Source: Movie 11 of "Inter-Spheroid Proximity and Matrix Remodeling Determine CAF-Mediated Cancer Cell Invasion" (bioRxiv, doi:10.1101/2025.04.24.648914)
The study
The authors embed spheroids of human MCF7 luminal breast cancer cells and 19TT breast CAFs in 3D collagen-I gels (3 mg/ml) and use time-lapse imaging to study how the cells and the matrix affect each other.

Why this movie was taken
It is the drug-treated half of a pair; Movie 10 is the vehicle control. Instead of two separate spheroids, one heterospheroid was made from about 500 MCF7 and 500 19TT cells. It is treated with Batimastat (BB-94, 30 µM), a broad-spectrum matrix metalloproteinase inhibitor. Red: MCF7 cells (mCherry). White: 19TT CAFs (H2B-GFP, a nuclear label). Green: collagen fibres, by confocal reflection. Single panel; whether it is one plane or a projection is not stated. Printed clock 0 to 48 h; 49 frames suggest about 1 h per frame, although the methods say 2 h. Scale bar 100 µm (from the matching figure). The treatment is known from the caption only, not from a label in the frames.

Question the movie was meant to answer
With the inhibitor present, what do the spheroid, the two cell types and the surrounding collagen do over 48 h?

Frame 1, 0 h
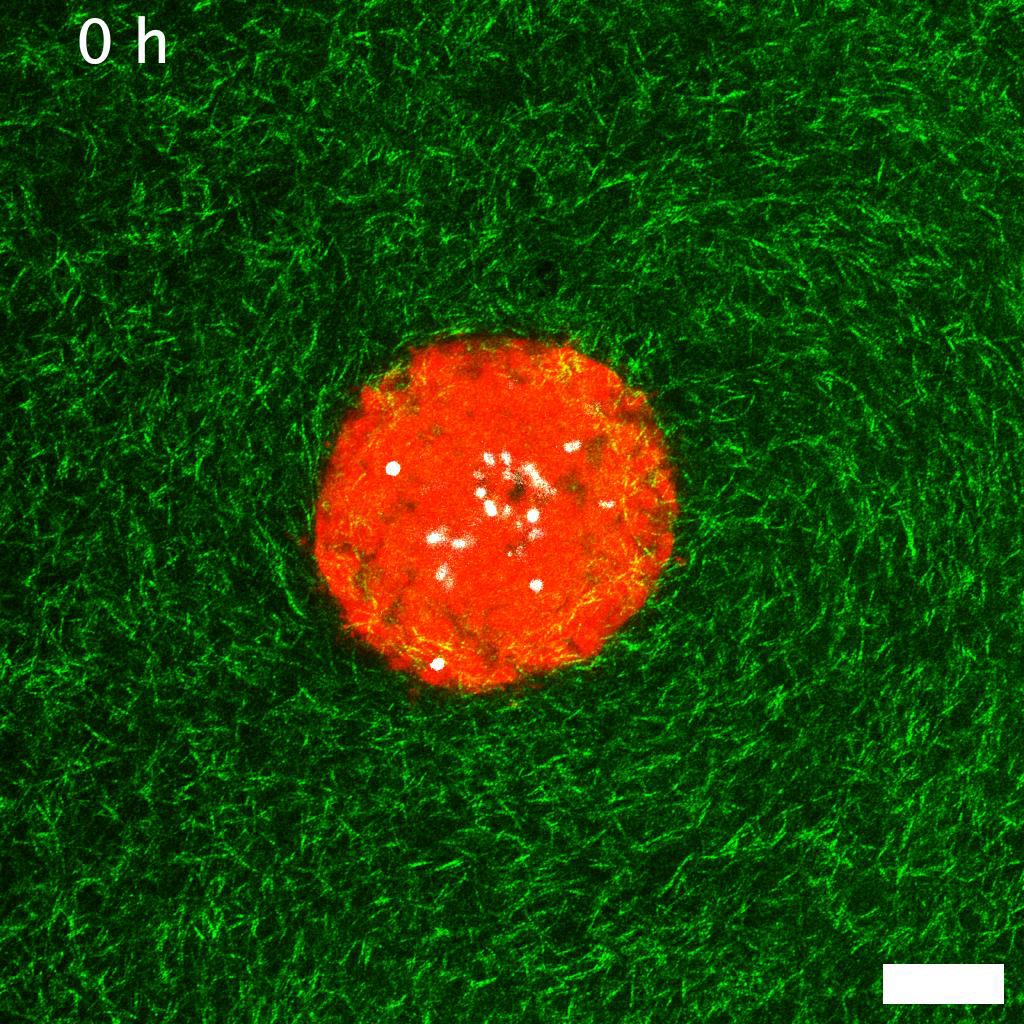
The system is a small breast tumour model, in which MCF7 luminal cancer cells and 19TT CAFs share one spheroid embedded in a collagen-I network. MCF7 cells are epithelial, cling to one another through E-cadherin and invade collagen poorly alone. CAFs are contractile and matrix-remodelling: in other systems they pull on fibres through integrins and actomyosin, and use metalloproteinases, notably membrane-bound MT1-MMP, to cut paths that cancer cells can follow. Batimastat blocks the cutting but not directly the pulling, so the experiment asks which behaviours need proteolysis.

At 0 h the spheroid is compact and round, about 300 µm across, and neither cell type has invaded. mCherry-positive MCF7 cells fill most of it, while the visible CAF nuclei gather mainly in the core, some around a small dark gap, with one near the margin. This probably reflects sorting during assembly; nuclei deeper or out of plane may be missed, and H2B-GFP does not show CAF protrusions. The collagen is a dense mesh of short fibres without radial tracks. Beside the spheroid many fibres run along its surface, so there is no sign yet of strong inward pulling. Fibres overlapping the spheroid's rim may lie over its curved surface rather than inside it.

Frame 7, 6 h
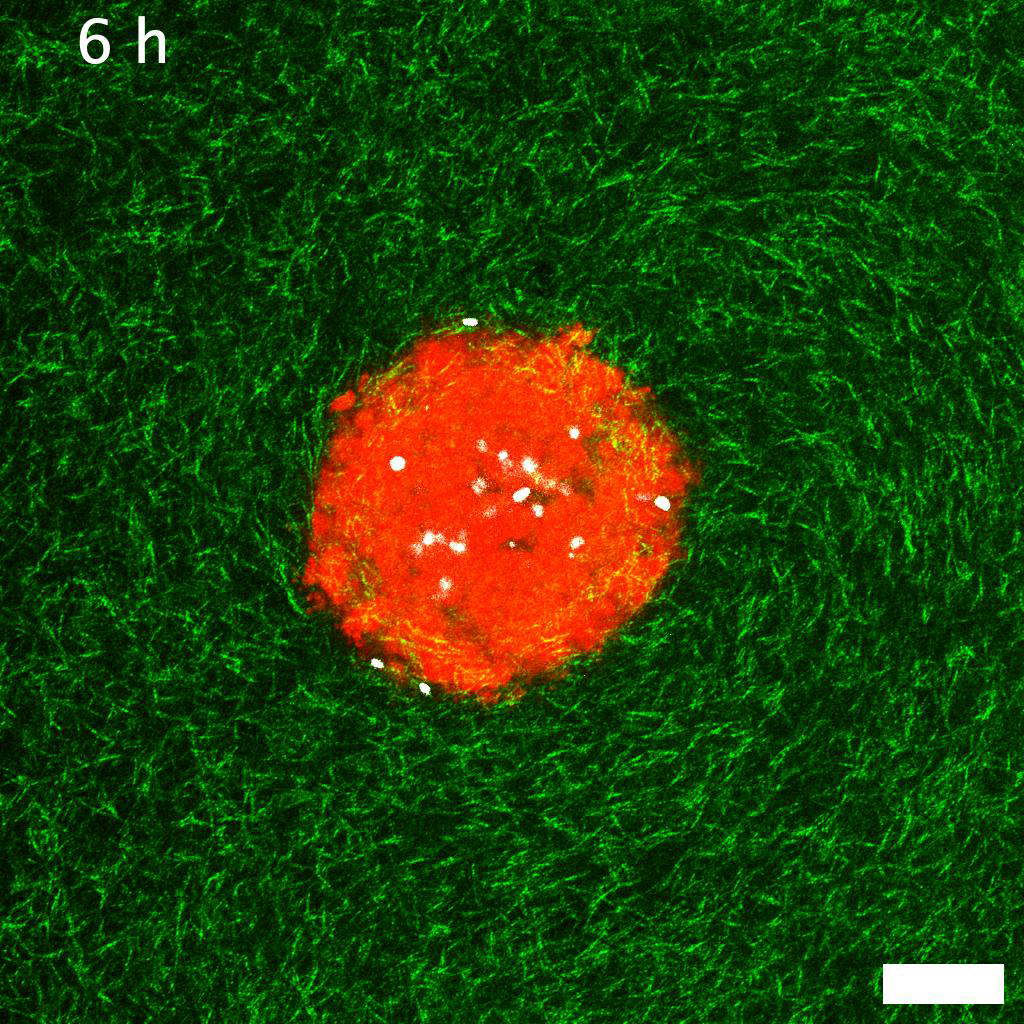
CAFs are moving to the tumour–collagen boundary, so metalloproteinase inhibition has not stopped their migration within the spheroid. Near the lower-left margin one rounded nucleus is replaced by two smaller ones at about 2 h. This looks like a CAF division, although a second nucleus entering the plane is possible. The pair then separates and reaches the rim. Other nuclei appear at the right margin from about 3 h and at the top from about 4 h. By 6 h the top nucleus is flattened along the surface just outside the MCF7 cells, as if its CAF is crawling along the interface or is squeezed against uncut fibres. Many CAFs stay in the core.

MCF7 cells remain cohesive, but their edge becomes rougher, with small multicellular bumps and only slight spreading. The collagen around the whole spheroid already creeps inward, by only 1–2 µm in 6 h, which suggests weak pulling, and it shows no radial tracks. CAFs probably reach the edge by exchanging places with neighbours, which needs no collagen cutting; penetrating the gel is the harder test.

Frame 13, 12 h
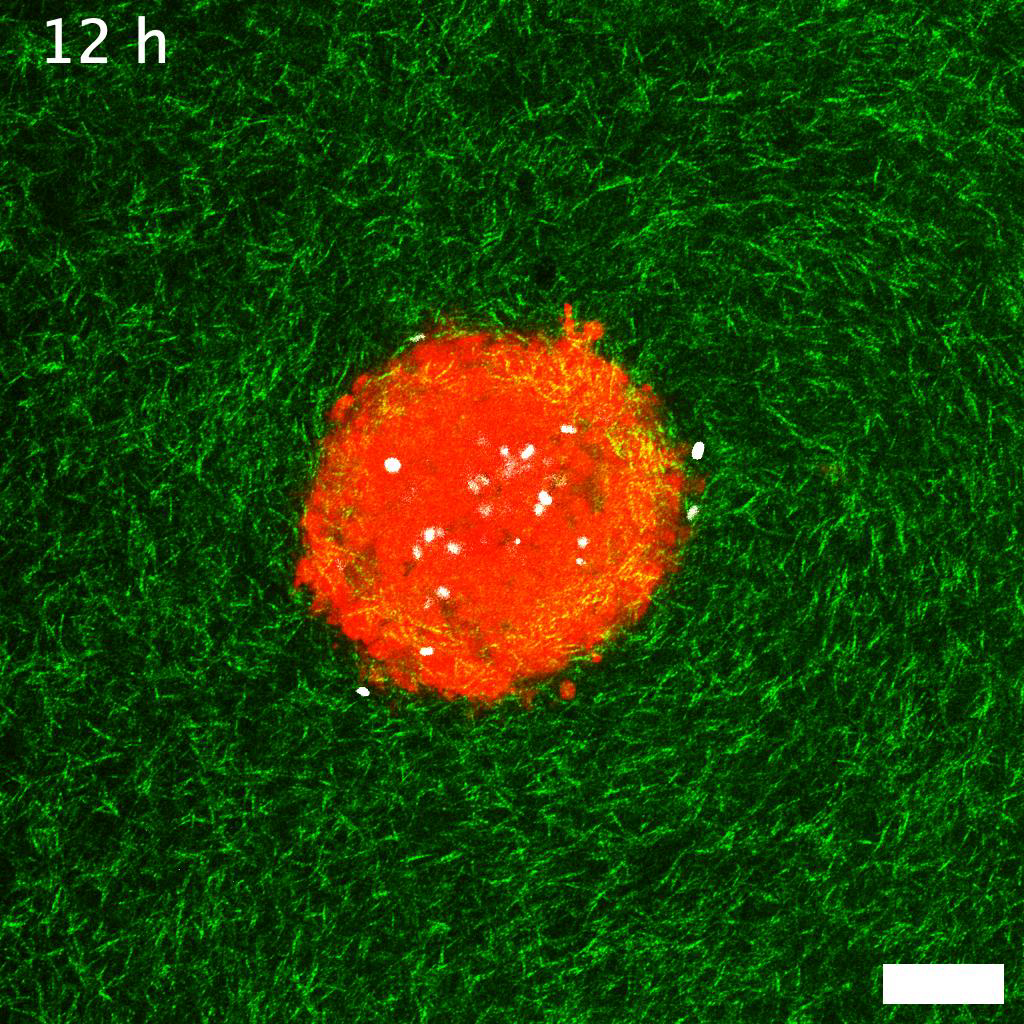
CAFs now leave the MCF7 mass, but they patrol its surface instead of entering the gel. The nucleus at the right margin crosses the rim by about 9 h, then slides along the boundary at roughly 10 µm/h. A second, dimmer nucleus appears just outside from about 8 h, more likely a CAF coming into the plane than a division. The flattened top nucleus also glides along the interface, first one way and then partly back, before fading as it probably leaves the plane, which favours crawling over being trapped. At the lower left, one CAF of the pair stays just outside while the other returns within the spheroid outline, so exit is reversible.

Uncut collagen probably steers them: a bulky nucleus passes more easily along the cell–matrix interface than through tight pores. MCF7 cells remain cohesive, with a short narrow projection at the upper right and one rounded cell or bud below, neither followed by a strand. The network is nonetheless under tension: fibres on all sides, even beyond 200 µm, shift inward by about 2–3 µm in 6 h. CAFs probably do the pulling, since collagen around the study's untreated MCF7-only spheroid hardly moves. The pull is weak but far-reaching, and forms no radial tracks.

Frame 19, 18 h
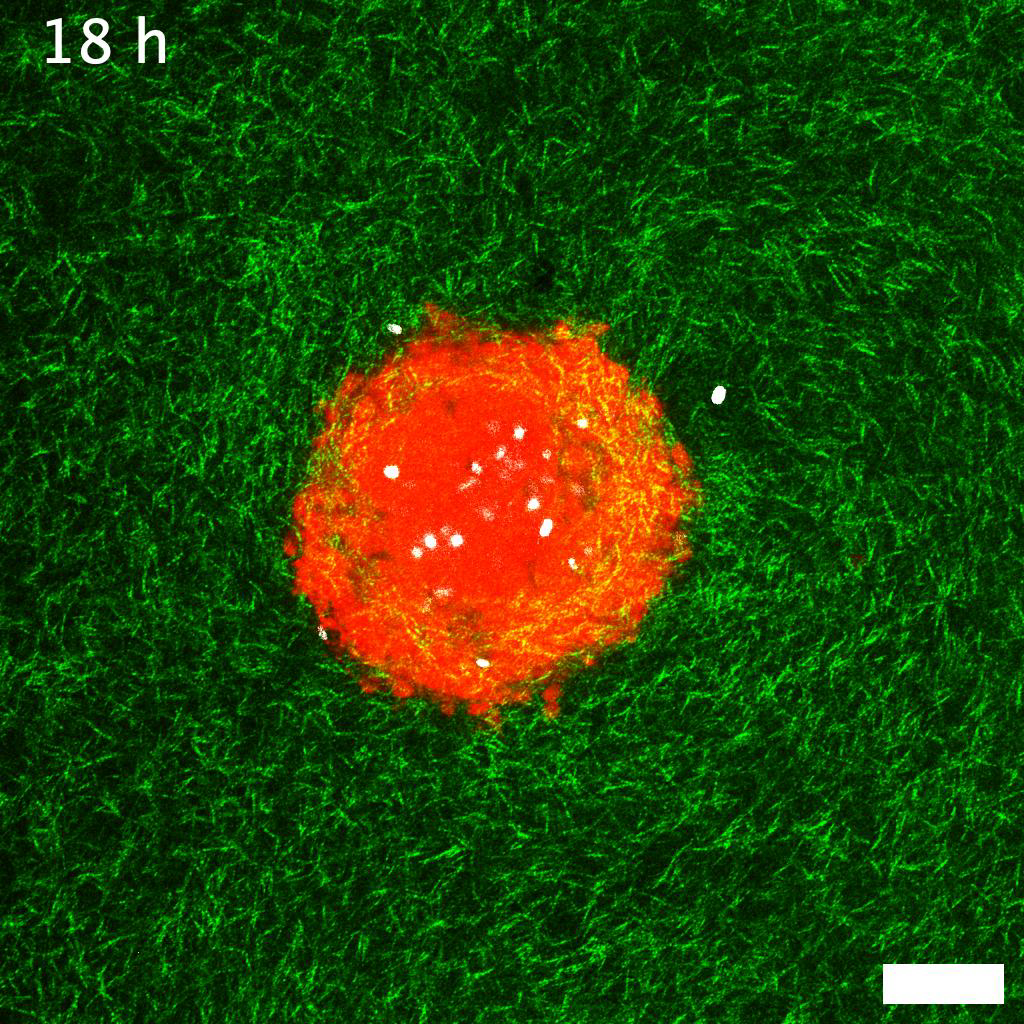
One CAF now leaves the spheroid surface and enters the gel, so surface patrolling is no longer the only behaviour. The right-hand nucleus, already just outside at 12 h, moves obliquely outward to about 50 µm from the MCF7 edge. It covers roughly 35 µm by 15 h but only about 12 µm in the next 3 h, while remaining short and oval. Individual CAFs can therefore penetrate collagen under Batimastat, probably by squeezing through existing gaps; the slowing may reflect tighter pores, or an ordinary pause. Incomplete inhibition cannot be excluded.

The probable sister CAFs part further: one follows the rim clockwise at about 10 µm/h, the other travels the opposite way just inside it. A nucleus reappears outside the upper left rim, probably the earlier gliding CAF.

No MCF7 cells follow the escaping CAF. They stay cohesive, spreading slightly with short buds, and the upper-right projection retracts. Collagen keeps moving inward on all sides, about 3 µm in 6 h, and its signal rises around the spheroid, most beside the right margin. Pulling is probably packing fibres against the rim, although altered fibre orientation could add to the signal. No clear radial tracks form.

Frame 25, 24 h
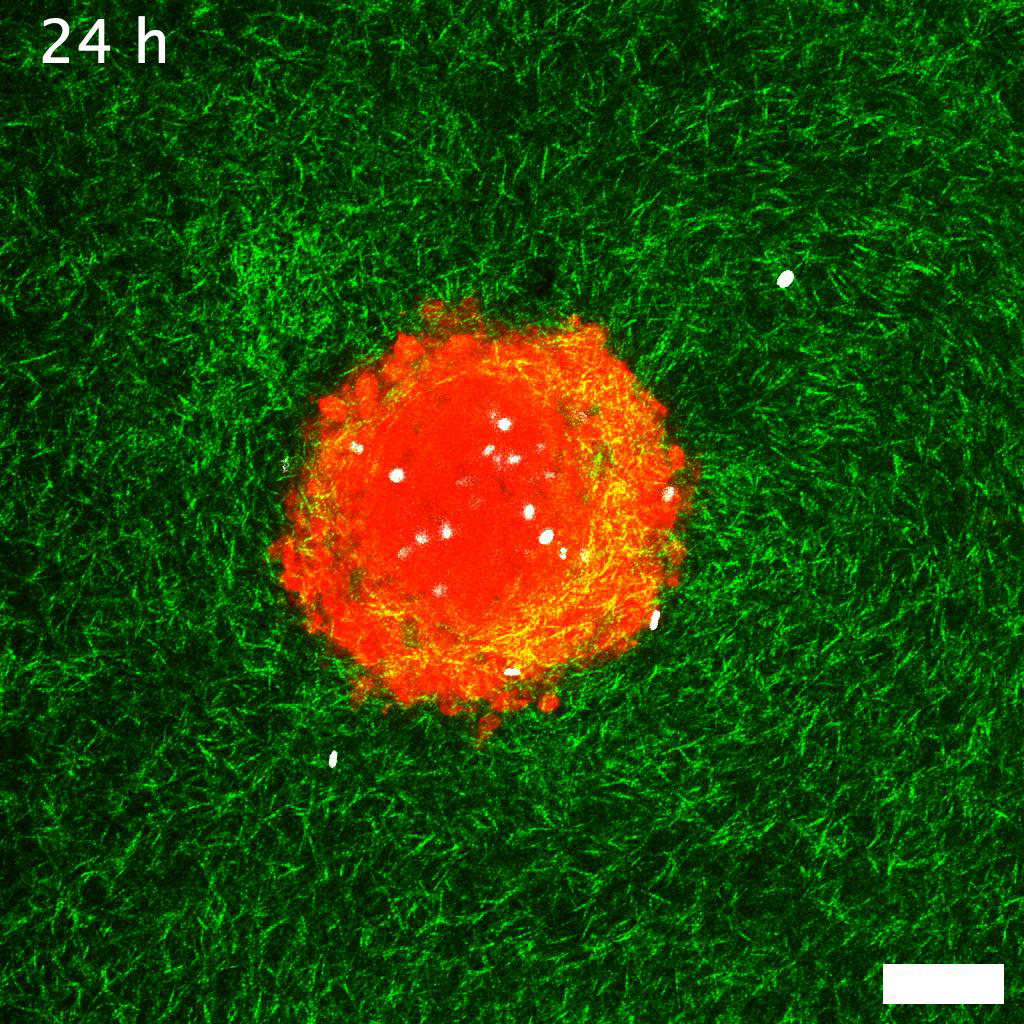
CAF escape under Batimastat now spreads to a second cell, so it is not a one-off. The first escapee speeds up from about 9 to almost 30 µm/h and ends roughly 145 µm from the MCF7 edge, its nucleus still short and oval. Its earlier slowing was thus a pause, not a lasting pore-size barrier. At the lower left a CAF, probably the rim-following sister, lingers until 21 h, then leaves in uneven steps to about 50–70 µm. Such stop-and-go movement fits a cell pulling itself through existing gaps, though incomplete inhibition remains possible.

Other CAFs still use the interface. The upper-left cell skirts the spheroid counterclockwise at about 30 µm/h, then fades, and new nuclei reach the right side. Many stay in the core.

MCF7 cells follow neither escapee. They bulge as rounded cells at the upper left from about 23 h but stay attached. The collagen is now visibly remodelled without being cut away. Fibres move inward by a further 3–4 µm in 6 h, their signal near the rim is about a fifth higher than at 0 h, and those that lay along the surface lose much of that order. This fits sustained pulling by CAFs, yet no lasting tracks form behind the escapees.

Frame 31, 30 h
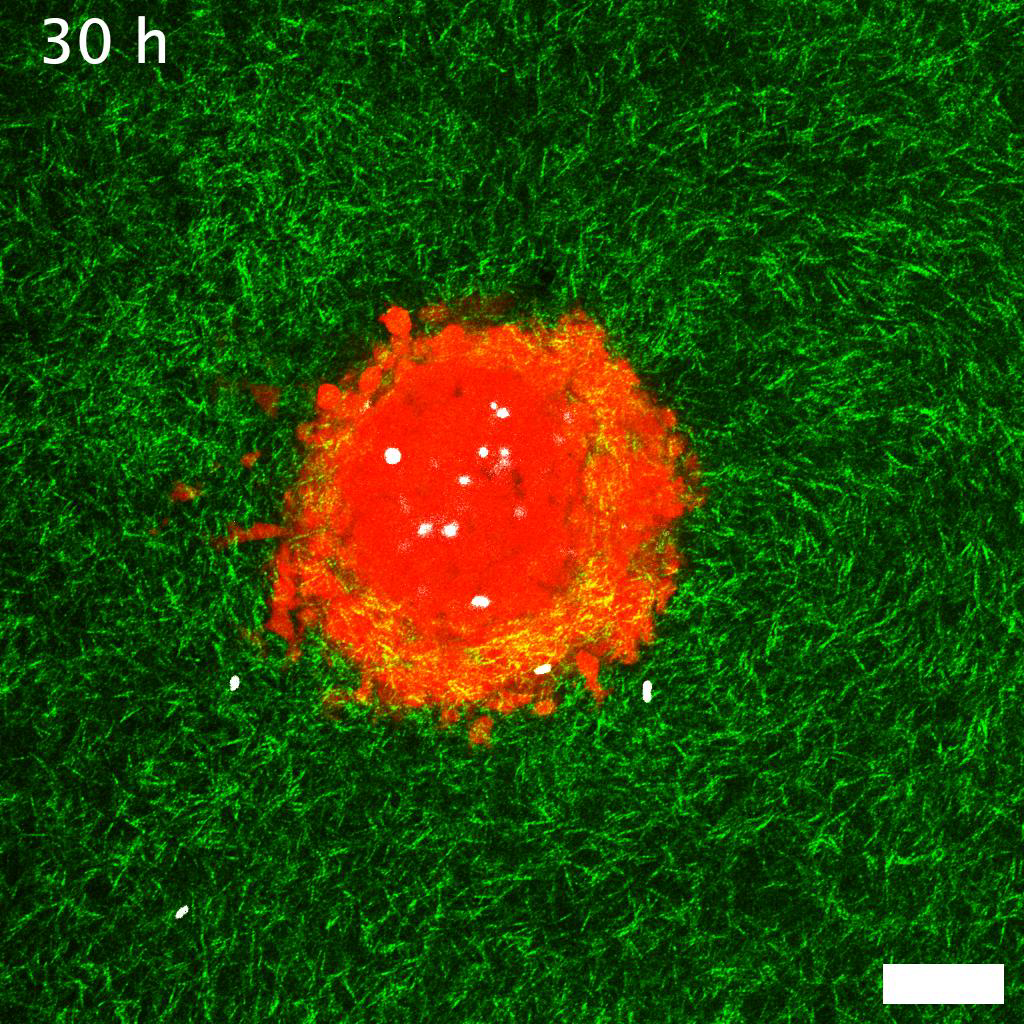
The system now changes in kind: MCF7 cells, until now only bulging, extend into the collagen on the left flank. From about 26–27 h mCherry-positive pieces appear beyond this rim. By 30 h a narrow projection and a broader outgrowth have formed there, with isolated patches up to roughly 95 µm out. The patches may be detached cells or slices through strands joined out of plane; cell fragments are also possible.

CAFs may lead part of this. One nucleus emerges at the same flank at about 28 h and is roughly 50 µm out by 30 h, with the outgrowth behind it, although the other patches have no visible CAF beside them. A short MCF7 projection also forms near a lower-right CAF that edges off the rim at about 10 µm/h.

The first escapee averages nearly 40 µm/h and leaves the field after 29 h. The second peaks near 50 µm/h, then slows, ending over 200 µm away. Uncut collagen is therefore a poor barrier to these CAFs, if inhibition holds. Inward collagen movement continues at 3–4 µm in 6 h. At the lower left, where the second CAF left, fibres gather for a few hours into a loose bundle running out from the rim. It spreads out again by 30 h, so pulling there makes a transient strand rather than a lasting track.

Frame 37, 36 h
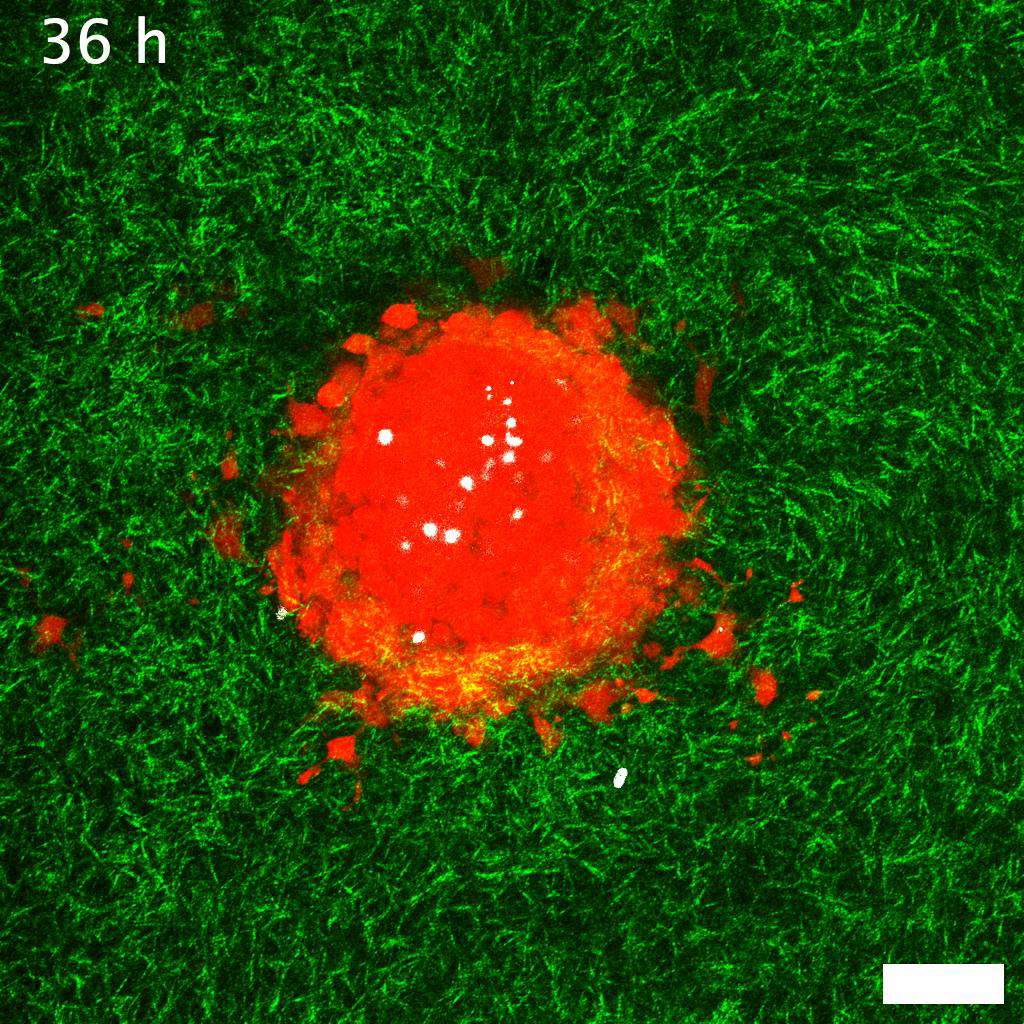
MCF7 dispersal now spreads around much of the spheroid, and single cells or very small groups become separate from the main mass. On the left, one mCherry-positive body can be followed from 32 to 36 h, moving outward at roughly 30 µm/h to almost 200 µm from the rim. This favours detached, motile cells over slices through fixed strands. On the right flank another leaves the rim at 32–34 h, paying out a thin tail. It carries a tiny H2B-GFP spot, perhaps swallowed CAF debris. At the lower right and lower left, others extend thin, branched processes, as if reaching through gaps in the mesh; cell–cell adhesion has probably weakened locally.

CAF leadership looks less general: the left-flank CAF barely moves until 34 h, then returns to the rim while MCF7 cells continue outward. At the lower right, an MCF7 cell touches a departing CAF at 31 h, but they diverge. Earlier guidance or secreted signals remain possible.

The second escapee leaves the field after 35 h. Small, bright H2B-GFP spots accumulate in the core, perhaps fragmented nuclei of dying CAFs. Collagen still moves inward, but its signal now falls beside the rim, first on the right and at the top, and the fibres overlapping the spheroid's edge begin to disappear. Spreading MCF7 cells may be displacing or covering them; shadowing by cells out of plane is also possible.

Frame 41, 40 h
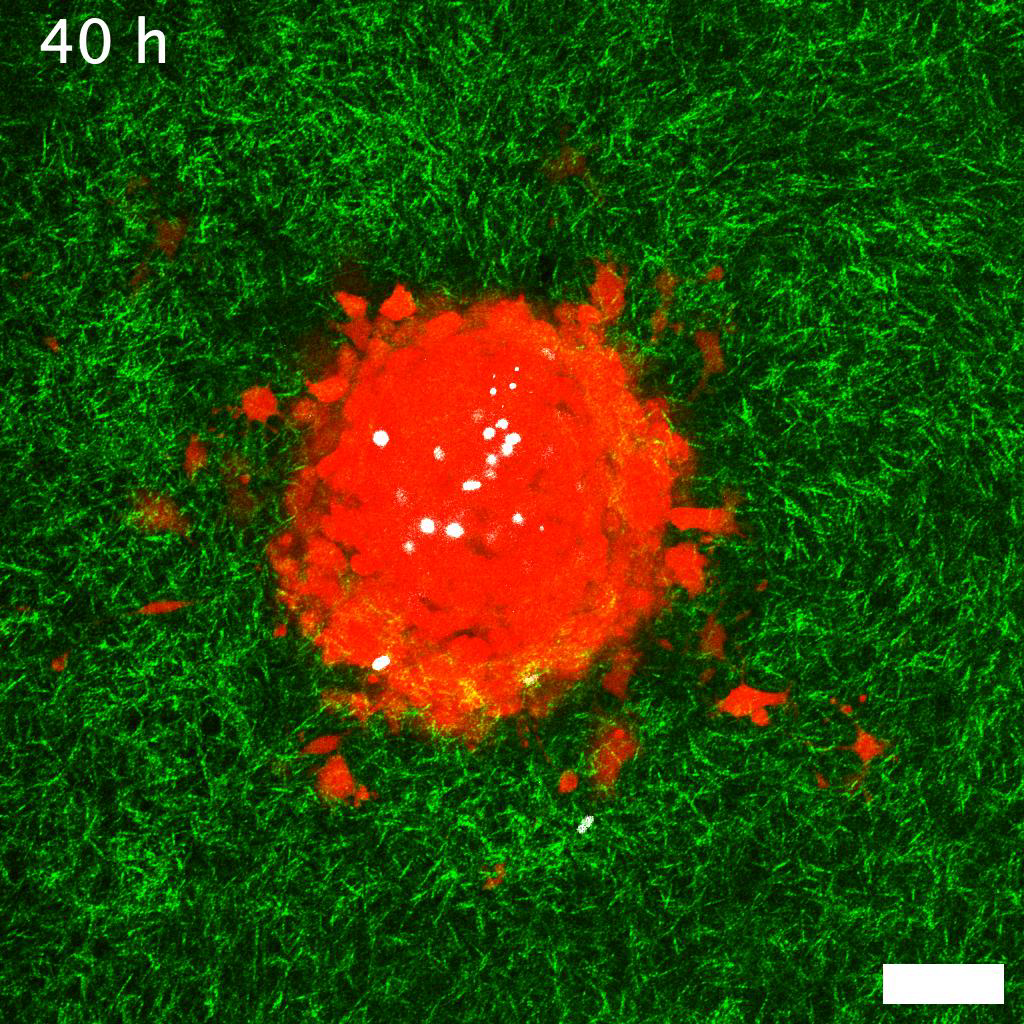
MCF7 escape continues on the right flank and extends above the spheroid, and most of it proceeds without a visible CAF in front. At the right rim, an MCF7 projection present at 37 h stretches to roughly 80 µm with a branched tip at 38 h, then shortens to a blunt stub. Such probing suggests that protrusions test gaps in the collagen and can be pulled back. At the upper left, a rounded MCF7 bud moves out at about 10 µm/h and looks separate by 40 h. Above the spheroid, a detached body travels at roughly 27 µm/h to about 100 µm from the rim. The leading MCF7 body on the left exits the field after 38 h.

The remaining visible CAF in the gel slows from about 17 to 8 µm/h, whereas another returns toward the lower-left rim. Core H2B-GFP spots barely move, consistent with dying or trapped CAFs. Dark gaps open inside the MCF7 mass, perhaps from loosened contacts or unlabelled CAF bodies.

The collagen now behaves differently. Its inward movement slows, and its signal is falling on every side of the rim, most on the right and at the top, while farther out it does not fall. The loss is therefore local: cells may be pushing fibres aside, or cells outside the plane may be shading them. No lasting radial tracks form.

